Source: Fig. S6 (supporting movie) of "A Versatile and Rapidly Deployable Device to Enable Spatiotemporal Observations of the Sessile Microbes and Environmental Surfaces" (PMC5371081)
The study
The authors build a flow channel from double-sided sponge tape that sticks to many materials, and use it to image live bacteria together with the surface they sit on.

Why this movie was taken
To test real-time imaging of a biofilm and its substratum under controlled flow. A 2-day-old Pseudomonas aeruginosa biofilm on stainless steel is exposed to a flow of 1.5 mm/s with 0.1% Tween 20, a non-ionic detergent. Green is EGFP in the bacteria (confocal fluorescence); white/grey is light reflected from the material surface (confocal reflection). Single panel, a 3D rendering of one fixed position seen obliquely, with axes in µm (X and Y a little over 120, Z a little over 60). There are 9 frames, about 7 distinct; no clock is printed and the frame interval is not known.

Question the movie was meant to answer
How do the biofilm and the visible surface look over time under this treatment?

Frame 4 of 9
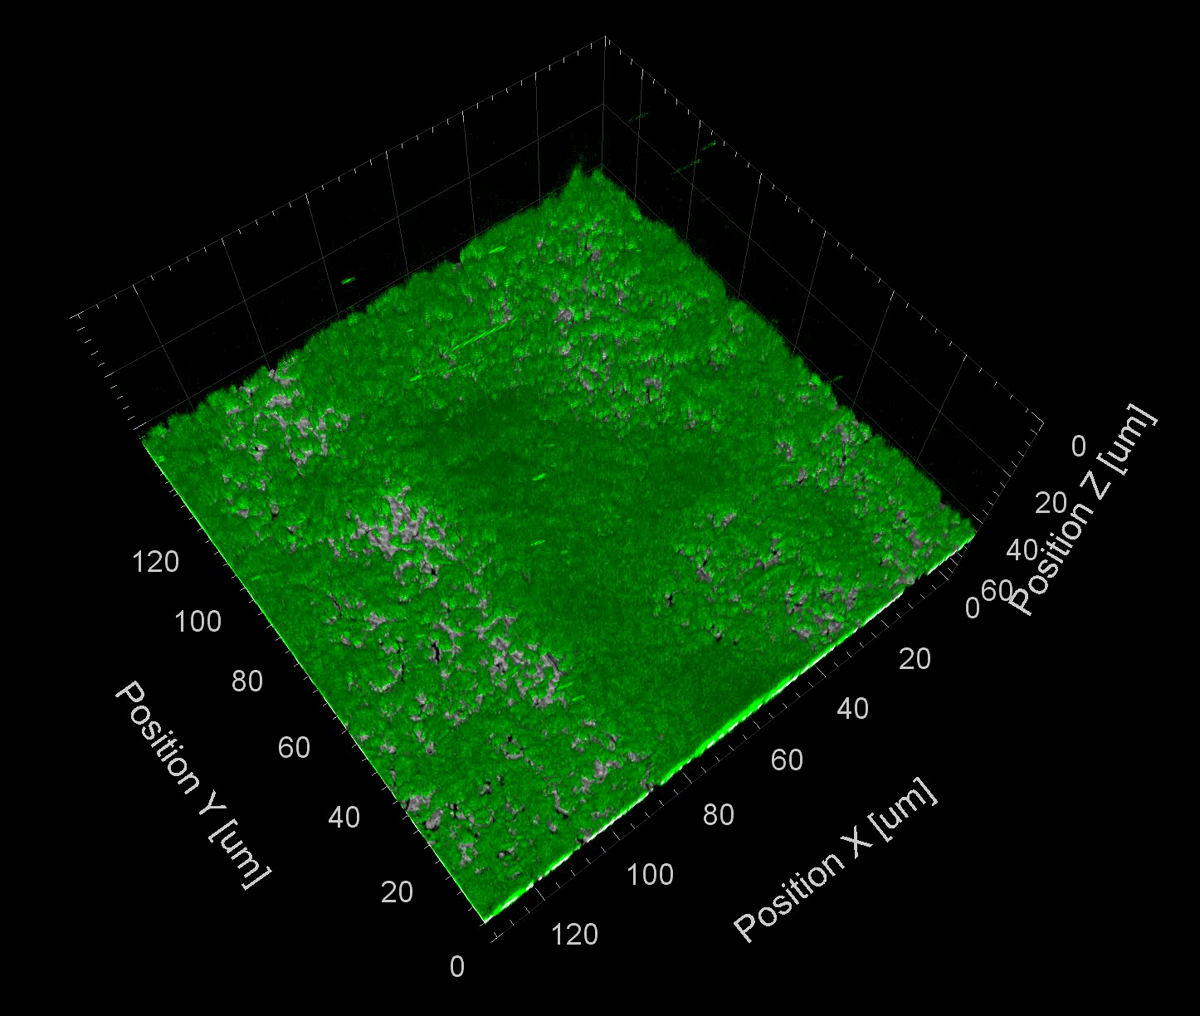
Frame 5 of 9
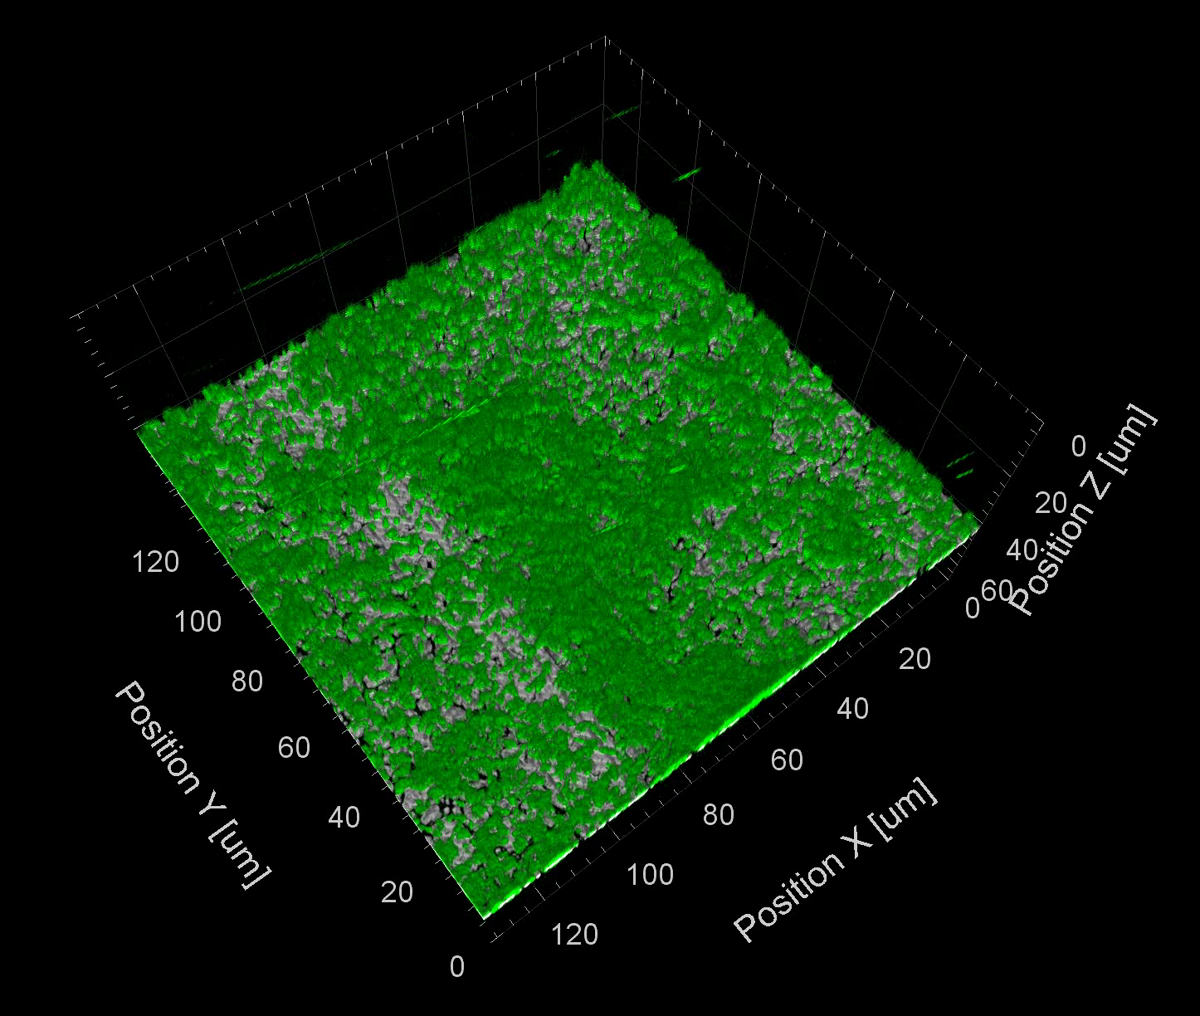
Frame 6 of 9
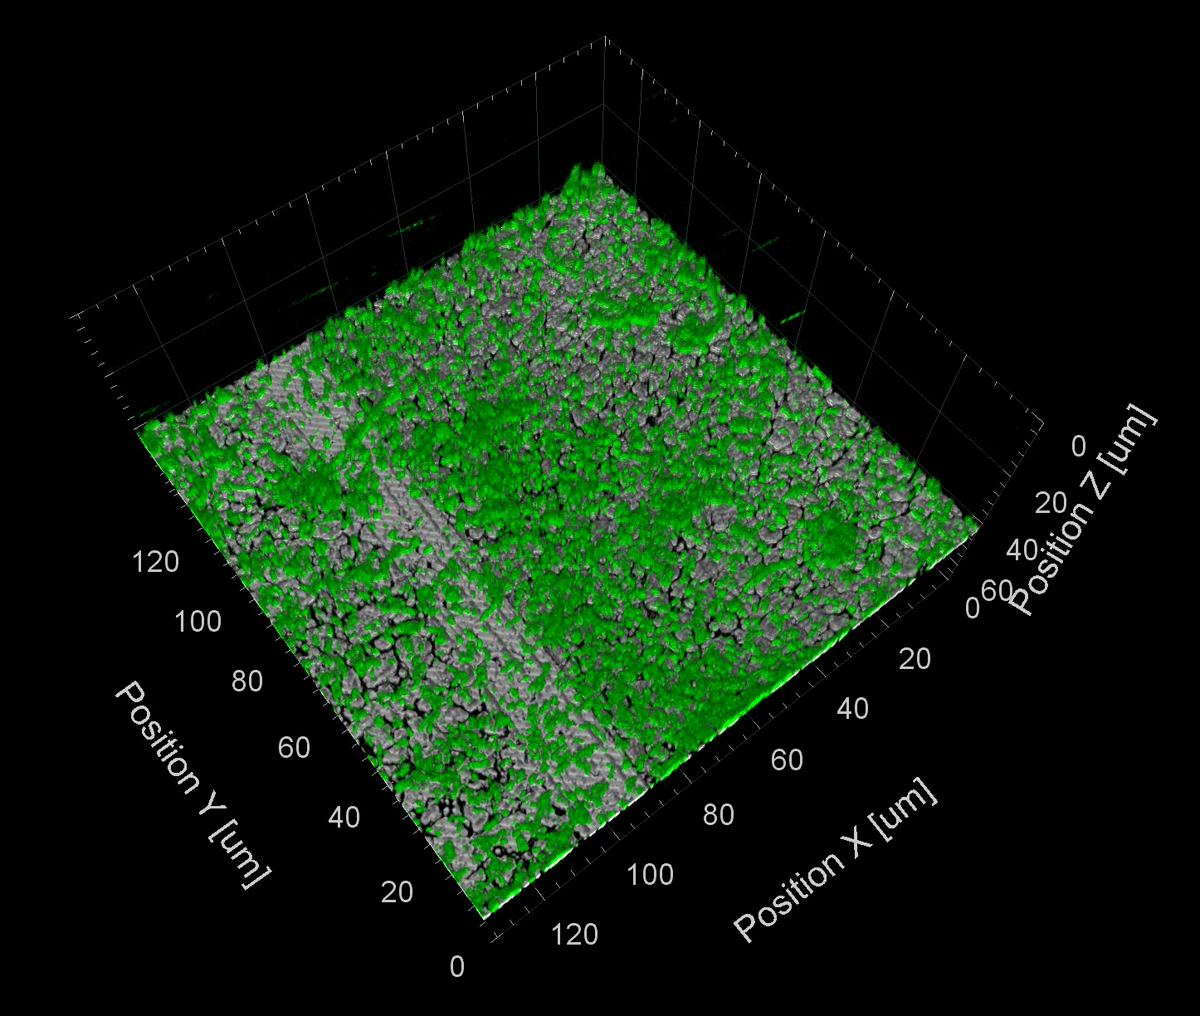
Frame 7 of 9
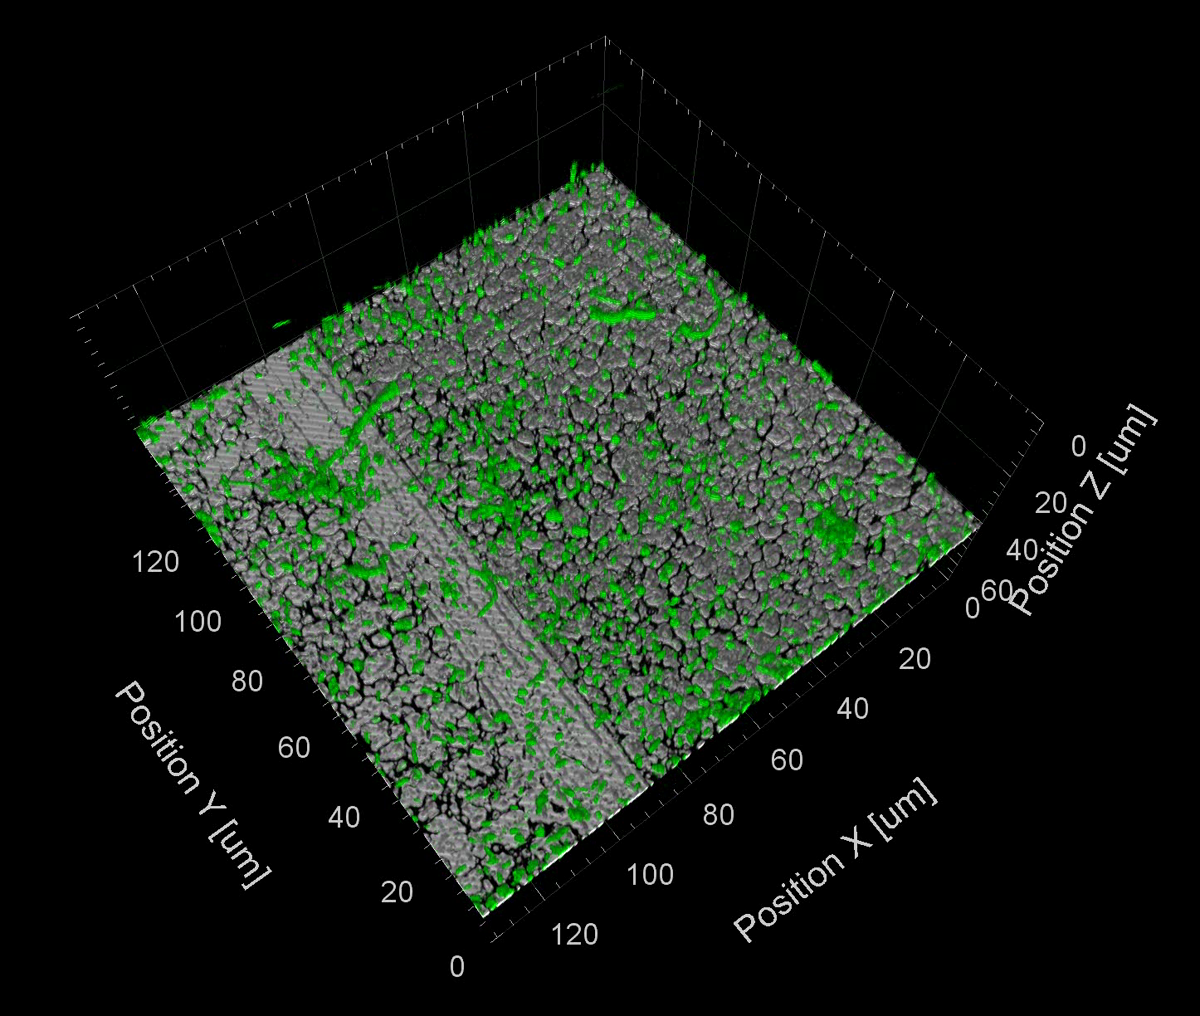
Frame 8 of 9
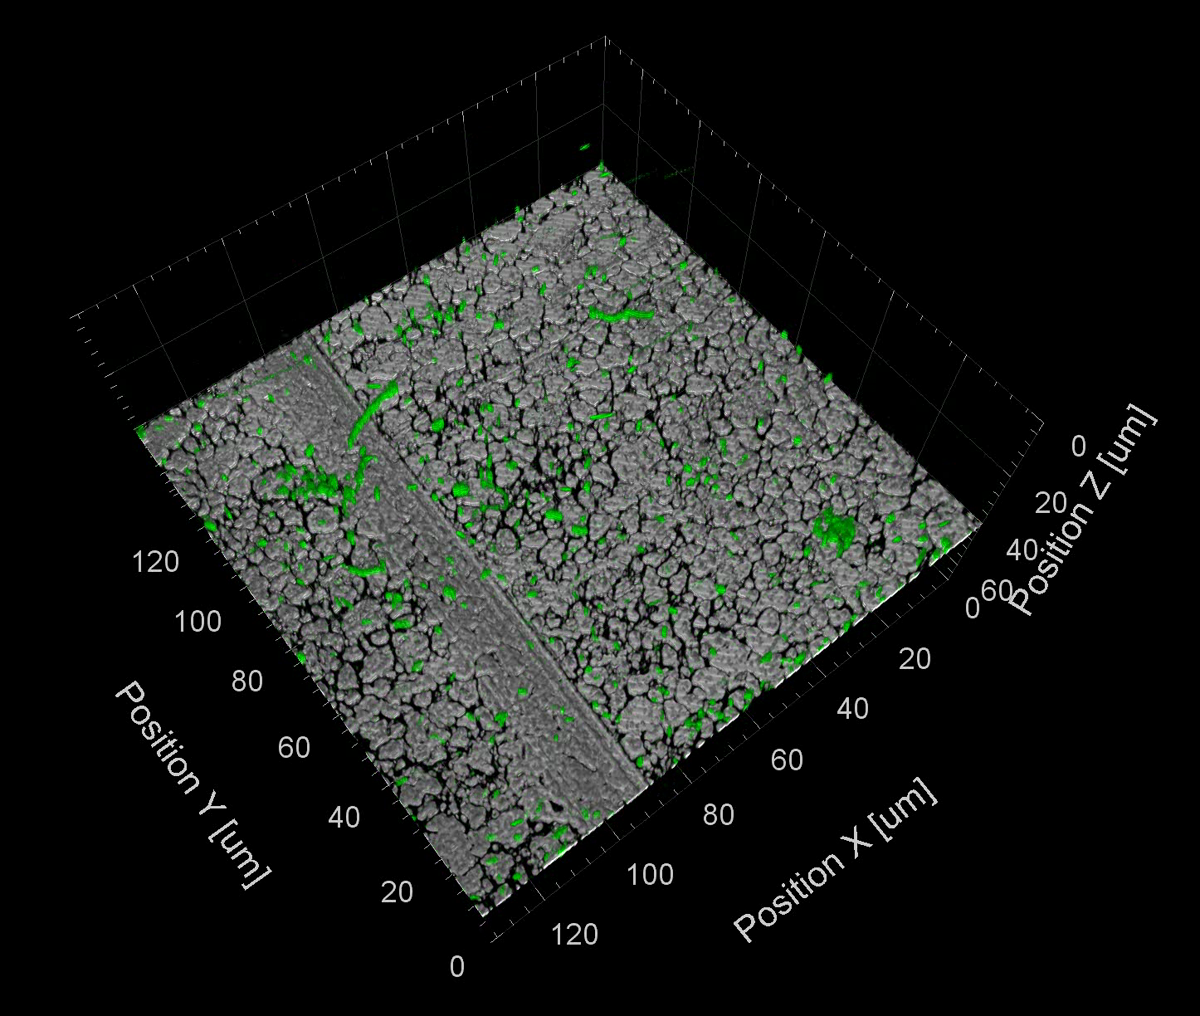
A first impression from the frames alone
The longest-lived clumps sit within or beside areas that cleared early. Seen: in frames 4 and 5 steel opens around the later positions of both clumps, yet these clumps are still recognisable in frame 9, while the thick centre, which opened late, ends almost bare. Inference: early opening and final retention may be set by different things. Opening may follow layer thickness, while retention may follow local bonding to the metal or dense matrix. Strongly bound founder microcolonies in a thin lawn could produce this. With only two clumps, it may be coincidence.

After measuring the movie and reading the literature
Last clumps did not prefer early-cleared steel
When detergent flow strips this bacterial film from steel, the two clumps that last longest stay covered while gaps open nearby, and remnants in general show no preference for patches that cleared early, so the suggested link is not there in this one field.

What cannot be tested comes first: there are no height maps, no matrix or adhesion stain, and only one field, so no cause is shown.

A two-day Pseudomonas aeruginosa film on steel is washed with detergent at raised flow, with stacks every 7.5 min from 15 min. The first reader noticed that the two longest-lived clumps seemed to lie within or beside places where steel appeared first.

The clumps are real, 2 of 2. While green cover over the field falls from 0.66 to 0.03 between frames 6 and 9, the clump beside the smooth band falls to 0.31 of its disc and the low-X clump to 0.66. They stay in place and shrink.

'Within early-cleared areas' fails. After registering on steel texture and flattening the oblique view, the footprints were 2% and 0% open in frame 5, when a tenth of the field was open. 'Beside' holds for 1 of 2: the band clump's surroundings opened early because the whole band did. The low-X clump's were average in a narrow ring (36-46th percentile) and, against my reading, mildly early in a wider one (69-73rd). The association does not generalise: 65 remnants show no preference for early-opening ground, the 12 largest average the 55th percentile, and the earliest-opening quarter kept the fewest cells, 1.5%.

Were the sites thick from the start, as the reader's refutation asks? Dark film serves as a proxy for thick film: it opens later and bulges at the cut edge in Fig. 2E. The low-X site is darker than its ring in 3 of 3 early frames once tilt is corrected for a 10-15 µm film, and Fig. 2E shows a dark spot there at 15 min. The band site is not robust: its result changes with frame, height and registration. So thickness is supported for 1 of 2 clumps. It is no general rule: only 4-5 of the 12 largest remnants were dark at the start, the third largest was bright, and early brightness does not predict final cover (rho near 0).

My best account, at about 55%, is that these two clumps were compact aggregates in a thinner film and were last to wear away. Strong local bonding remains possible. The weaker part of the reader's idea, that opening and retention follow different things, is not excluded, but 3% final cover gives little to correlate.

The paper reports only falling biomass, although Fig. 2E displays the clumps. The nearest other paper opened shows leftover Listeria aggregates on steel after flow, without opening times. Nothing new is established.

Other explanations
1. First reader's idea: founder microcolonies strongly bound to metal, with early opening and retention set by different things. About 20%. FOR: brightness predicts opening but not final cover, so retention is indeed not set by thickness across the field; the thick centre ended nearly bare; A is not firmly thick at the start. AGAINST: no preference for early-opening ground in 65 remnants; footprints did not open early; B was dark at the start. Bonding and matrix are untested.
2. Coincidence or geometry: A lies at the border of the smooth band, which opens early along its whole length, and B's neighbourhood is average to mildly early. About 15% as the whole account of both clumps, that is with no special thickness or bonding; it also explains A's position under the best explanation. FOR: two clumps, one field. AGAINST: their footprints were persistently more covered than random sites.
3. Shelter by steel texture. About 5%. FOR: A is at a grain/band border. AGAINST: B lies over ordinary grains and other pits are bare. Not measured.
4. Rendering artefact (opaque view, tilt, display change between frames 3 and 4). About 5% as the whole account. FOR: tilt shifts thick film by several µm. AGAINST: fixed position over frames 6-9 and clumps visible in Fig. 2E from another viewpoint.

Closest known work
Nearest: PMC5371081 (source, opened): same field and pictures; does not analyse where residues lie.
PMC5761963 (opened at passages): 48-h Listeria films on stainless steel after 0.16 Pa flow, alone or with NaOH; small aggregates (mutants, rinsing) or evenly spread single cells (NaOH) remain. Same: residues on steel after flow. Differs: species, agent, end-point only, no opening times.
PMC10093742 (opened at passages): Listeria film under electrolysed water removed layer by layer. Same: progressive thinning. Differs: species, agent, glass, no tracking of single clumps.
PMC5658628 (opened at passages): staphylococcal film on steel fails cohesively, leaving bacteria on the steel. Differs: sliding contact, no imaging of residues.
PMC2654510 (opened at passages): Psl surrounds P. aeruginosa microcolonies and holds cells on the surface; no detergent removal.
PMC3856045, PMC8228086 (not opened, abstracts only): Pseudomonas detachment under shear, or chemical plus shear.
Left as new: nothing established. I found no paper mapping local opening time against final clumps, but the search covered only open PMC titles and abstracts, and the association is absent here.

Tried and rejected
Raw overlay without registration: rejected, steel shifts about 11 px between frames 6 and 9. Uncorrected brightness gave no firm dark spot at A or B in frames 1-3. Tilt correction used a scanned height, not a measured one. Height from the bright front edge failed, too noisy. 'Initially thick sites keep the large remnants' was tested on 12 objects and failed as a general rule. My earlier statement that B's surroundings were average depends on ring width: 36-46th percentile narrow, 69-73rd wide. Frames 1-3 are not exact repeats. Frames 1-4 are registered only to about 7 px; exposure results hold for both shifts in frame 4, brightness at A does not hold.

